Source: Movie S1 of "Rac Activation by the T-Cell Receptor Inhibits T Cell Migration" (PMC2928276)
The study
The authors use primary human T cells, activated with phytohemagglutinin and IL-2 and kept in culture for 10 to 15 days. They ask how signals from surface receptors, in particular the T-cell receptor, affect the shape and migration of T cells on ICAM-1, a ligand for the T-cell integrin LFA-1.

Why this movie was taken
T cells migrating on an ICAM-1-coated surface were given 6-µm beads coated with antibody. Here the antibody is against CD28, a co-stimulatory receptor; this is the control condition, and a companion movie uses beads coated with anti-CD3. The cells are untransfected and there is no fluorescent marker: this is a single greyscale transmitted-light panel, taken with a 20× objective. Both cells and beads are in the field, but nothing is labelled. One frame every 30 s; the caption says 15 min, but the file has 26 frames (about 12.5 min at that rate). No clock or scale bar is printed.

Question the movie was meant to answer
What happens to the shape and movement of a migrating T cell when it meets an anti-CD28-coated bead?

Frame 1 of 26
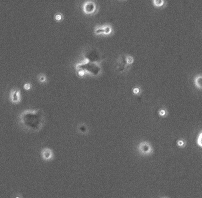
Activated human T cells crawl on this surface by gripping ICAM-1 through their integrin LFA-1. In T cells generally, actin polymerisation pushes out a flat lamellipodium at the front, while myosin II contracts the rear, or uropod, and helps release its adhesions. The beads add a second, local contact: their antibody can bind and cluster CD28, which normally supports T-cell-receptor signalling. Because the receptor itself is not engaged, this control asks whether touching and ligating a co-stimulatory receptor is enough to make a migrating cell stop, round up or turn.

The population starts out mixed. A few cells are well spread, their thin bodies dark in this transmitted light: one broad cell on the left, and a central group, probably two cells touching, with bright, thicker ridges that may be uropods or folded edges. Other cells are round or short and phase-bright, so they are probably loosely attached and not crawling. The small, uniform bright rings are most likely beads, several lying free. A thin, faint cell right of the central group carries a wider, dimmer ring at its edge, so this is more likely a bleb or a rounded part of the cell than a bead. Another bright body, a bead or a thick uropod, touches the central group itself. A single frame cannot show who is moving, or whether this contact is bound.

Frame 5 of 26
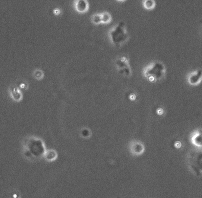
The two central T cells separate and crawl off in different directions, confirming that the group was two cells. One carries the bright body with it. That body now resolves into the same ring as the free beads, so it is a bead, not a uropod. The cell hauls it about ten bead diameters in 2 min, roughly 30 µm/min, staying spread as it turns. The bead rides at the rear or side, so it is firmly held, probably through CD28, though non-specific sticking would look the same. Contact here does not stop lamellipodial protrusion or adhesion turnover on ICAM-1. On the way the cell comes up against a free bead, apparently pushes it by more than one diameter, and leaves without it.

The carrier also reaches the thin cell with a narrow front process, stays against it for about a minute and then pulls away. The thin cell lengthens during this contact but hardly travels, and the ring at its edge breaks into small bright spots, as a bleb might and a bead would not. The bead-free partner and the broad left cell also crawl, the latter coming to rest against a rounded cell. Loose cells and other free beads merely drift.

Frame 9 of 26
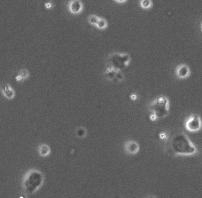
The bead-carrying T cell keeps migrating and steering, so holding an anti-CD28 bead has neither arrested nor rounded it. It runs up against a rounded cell, narrows along it, then respreads and turns away, covering roughly 60 µm in 2 min. The bead stays toward its rear, consistent with actin flow carrying bound receptors back to the uropod, though surface sticking could do the same. The turn follows contact with a cell, not a new bead.

The cell has now just met a second bead at its forward side and displaced it by over one diameter. A broad cell from the right also meets a bead at its leading edge and shifts it forward, keeping its fan shape, with a thick, bright rear. Both fronts are still advancing, but these contacts are at most about a minute old.

The left cell leaves its rounded neighbour and crawls about 30 µm, so that stop was brief. The bead-free cell now touches the thin cell, which shifts modestly, perhaps pushed.

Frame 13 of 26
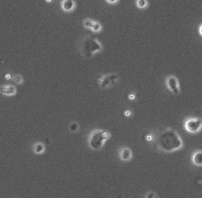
The bead-carrying T cell now shows two outcomes of contact. It pushes the second bead ahead for about two bead diameters in 30 s, then slips past and leaves it behind within about another minute, so no durable bond formed. Its first bead stays at the rear as the cell travels about 60 µm in 2 min. The rear briefly stretches against a rounded cell, then releases, as expected when myosin contraction and adhesion turnover still work.

The broad cell keeps its bead in front: it nearly stalls for about a minute, becomes angular with a narrow extension to the bead, then respreads and advances, nudging the bead forward. That pause may be mechanical or a brief CD28 response, but it is not lasting arrest.

The bead-free partner leaves the thin cell and crawls off as a fan with a contracted rear. A rounded, bead-free cell elongates, probably polarising.

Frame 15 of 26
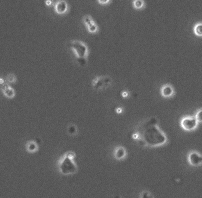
The bead-carrying T cell is still polarised and fast. It covers about 30 µm in this minute and turns roughly a quarter circle, while the bead stays on its narrow, bright rear. The rear therefore realigns behind each new front, as expected if bead and uropod are coupled, though passive sticking still fits.

The broad cell keeps its fan shape and thick rear, and pushes its bead forward by about one bead diameter beyond the shift shared by the field. Its lamella now spreads to both sides of the bead, so protrusion continues after contact. Whether CD28 is holding the bead or the front is merely pushing it remains unclear.

The bead-free partner loses its fan, slows and puts out a new process at a different side, so such reshaping does not require a bead. The cell that had elongated rounds up within 30 s, so it was not polarising stably.

The thin cell moves no more than nearby free beads, so it is essentially stationary.

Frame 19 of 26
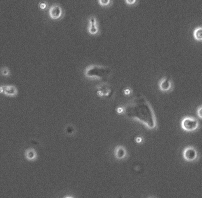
The broad cell repolarises and lets go of its bead, so neither this contact nor the earlier pause led to capture or arrest. Within 30 s its lamella withdraws from the bead and new protrusions form at what was its flank. The cell then crawls away, leaving the bead near its old position. Any CD28 bonds were probably too few or too weak to resist the cell's pull, though mere pushing would also fit. Its rear narrows to a V as the front spreads into a broad fan, which has just reached another free bead without clearly pushing it.

The carrier cell moves out of view still dragging its bead, which briefly hung on a narrow rear extension, so that bond bears load.

The bead-free partner adopts its new process as a front, crawls to the thin cell, then turns alongside it and regains a fan with a curved rear. The thin cell shifts and becomes more compact and lumpy around this contact, perhaps pushed or contracting. Cell contact, then, also accompanies turning without a bead.

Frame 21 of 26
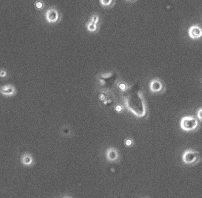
The broad T cell redirects its front again and keeps crawling, so meeting another anti-CD28 bead does not arrest it or round it up. It briefly spans two beads; within the next 30 s, the lamella withdraws from the first and that flank becomes thick and bright, probably by local contraction. The front narrows past the second bead while the V-shaped rear advances about 15 µm in a minute. The second bead shifts forward by roughly one diameter, against the local drift, so the front is pushing or pulling it. The first moves less than nearby free beads, suggesting brief restraint, but not capture. Steering by the beads is possible, but this cell also turned before touching them.

The bead-free partner swings toward the second bead and, in the last 30 s, loses its curved rear and becomes compact and irregular. Its edge now lies near that bead; whether it touches it, or the bead caused the change, is unresolved. The thin cell still does not crawl.

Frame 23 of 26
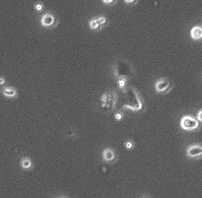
The bead-free partner becomes polarised again while touching an anti-CD28 bead, so contact does not hold it in the compact state seen last time. Its irregular body first draws into a thick-edged spindle ending at the bead. Within the next 30 s it spreads into a thin fan beyond the bead, its body roughly 13 µm further on. The bead, now at its rear, shifts nearly one diameter the same way relative to the local drift. The cell is probably towing it, through CD28 or non-specific sticking, though the broad cell also borders this bead and could have pushed.

The broad cell slows, then opens its bright flank into a new lamella toward the thin cell, leaving the thick rear opposite. The contraction inferred earlier was therefore reversible. The first bead moves away by nearly one diameter beyond drift, arguing against lasting restraint. The thin cell stays in place. Two rounded cells without visible beads elongate, so shape change alone is not a bead response.

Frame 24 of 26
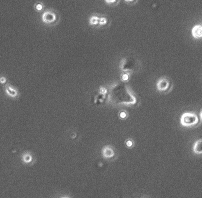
The two crawling T cells keep their front-rear polarity beside anti-CD28 beads, so contact still does not stop or round them up. The bead-free partner advances roughly 6 µm in 30 s, with its rear a short, bright arc against its bead. The bead moves nearly one diameter the same way, somewhat beyond local drift. Because the broad cell is turning away from that direction, its push is now a weaker explanation and towing a stronger one, though CD28 bonds and passive sticking still look alike.

The broad cell commits to the flank lamella it opened last time. Its V-shaped rear follows by about 5-7 µm, probably pulled forward by myosin contraction. The first bead is left with a clear gap, so it is not held.

The thin cell becomes more irregular and shifts several micrometres ahead of this lamella, consistent with being pushed, although active contraction is possible. One recently elongated cell is round again, so it had not polarised stably.

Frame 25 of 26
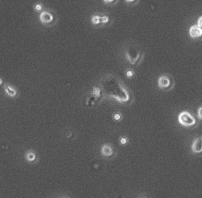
The bead-free partner keeps crawling and now seems to be losing its anti-CD28 bead. Its rear sharpens into a curved, V-like edge and advances roughly 7 µm in 30 s. The bead follows by nearly one diameter, opposite to the nearest free beads, so it was pulled for at least part of the interval. A gap of several micrometres now separates the two. Either the bond broke as the rear retracted, or a tether too thin to resolve remains. Compared with the first carrier's firmly held bead, this attachment looks weaker or shorter-lived.

The broad cell rounds its new lamella into a fan beside the thin cell, and its rear follows by about 6 µm and curves inward, so the turn is now established without either bead in contact. The thin cell shifts by little more than the nearest free bead, so the push suggested last time is less certain; some of that movement may be drift.

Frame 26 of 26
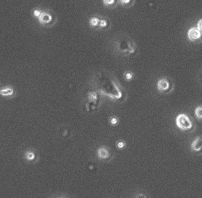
The bead-free partner breaks away from its anti-CD28 bead, so the attachment suspected of failing has now failed. Its rear moves about 10 µm onward while the bead only drifts like its free neighbours, widening the gap to roughly three bead diameters and making a hidden, load-bearing tether unlikely. The cell spreads thinly to one side, and its V-like rear becomes faint and broken, probably as contraction relaxes or shifts during a turn. It does not round up.

The broad cell keeps crawling without bead contact: its lamella extends thinly past the thin cell, and its rear narrows to a sharper V and advances about 7 µm. The thin cell moves with the nearest free bead, so the push suggested earlier is not supported.

Across the movie, CD28-bead contact ended in carrying, pushing or release, without lasting arrest or rounding in the cells that were crawling. Receptor ligation itself was never visible, so weak CD28 binding and non-specific sticking remain unseparated.

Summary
Activated T cells crawl on ICAM-1 through LFA-1. In T cells generally, actin drives the front lamella while myosin contracts and releases the rear (PMC4136924). Three crawling cells met anti-CD28 beads here. By 2 min, two central cells had separated, and one hauled a bead at its rear or side at roughly 30 µm/min. It kept the bead through several turns, pushed and left a second bead at 4-6 min, and crawled out of view by about 8.5 min.

A broad cell met a bead by 4 min, slowed for about a minute, nudged it forward, then repolarised and left it at about 7.5 min. It spanned two other beads at about 9.5 min, then turned away along a former flank. The initially bead-free partner went compact near a bead at 10 min, repolarised by 11 min, probably towed it, and broke free by 12.5 min. Most rounded cells never crawled. One thin cell, probably without a bead, did not crawl on its own, but shifted by some tens of micrometres in all, largely while neighbours touched it.

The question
After contact, migrating cells kept or soon regained front-rear polarity and went on crawling: they carried, pushed or left the beads. None showed lasting arrest or rounding. Carrying shows in frames 2-17, contact and release by the broad cell in frames 8-16, and repolarisation beside a bead, then detachment, in frames 21-26. Brief pauses and reshaping occurred, but similar changes occurred without beads.

The movie answers the question partly. The absence of lasting arrest is clear, but only for three cells, and the first carrier's initial contact came before filming or went unresolved. CD28 ligation was never visible, so weak engagement cannot be told from non-specific sticking. In the companion anti-CD3 movie, the one crawling cell rounded up over its bead within about 3 min of contact and then shifted less than about 10 µm in 8 min, at the stated frame interval. That is the response missing here, though each movie shows very few cells.

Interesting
First, one bead stayed at the rear through repeated turns for about 8 min, while others detached within minutes. On crawling human T cells, integrin-bound beads are dragged to the rear in about a minute (PMC8058417). Here the broad cell's bead stayed in front for about 3.5 min, so it was probably never coupled to that flow, whereas the carried bead may have been. Retention may depend on bond number. The positions are clear; the mechanism is a guess. Isotype-antibody beads, graded antibody densities and imaging of tagged CD28 and actin would test it.

Second, the broad cell's thick, bright flank, probably contracted at 10 min, became a lamella by 11 min. Local contraction may thus switch quickly to protrusion, allowing sharp turns. The shape change is clear, but contraction is inferred. Myosin and actin reporters, with local ROCK inhibition, would test it.

Third, some rounded cells without visible beads elongated, then rounded again within 30-60 s without sustained crawling. They may polarise but lack enough LFA-1 adhesion to gain traction. I have low confidence, because loose cells could simply tilt or roll. Staining for active LFA-1, interference reflection imaging and manganese activation could distinguish these.

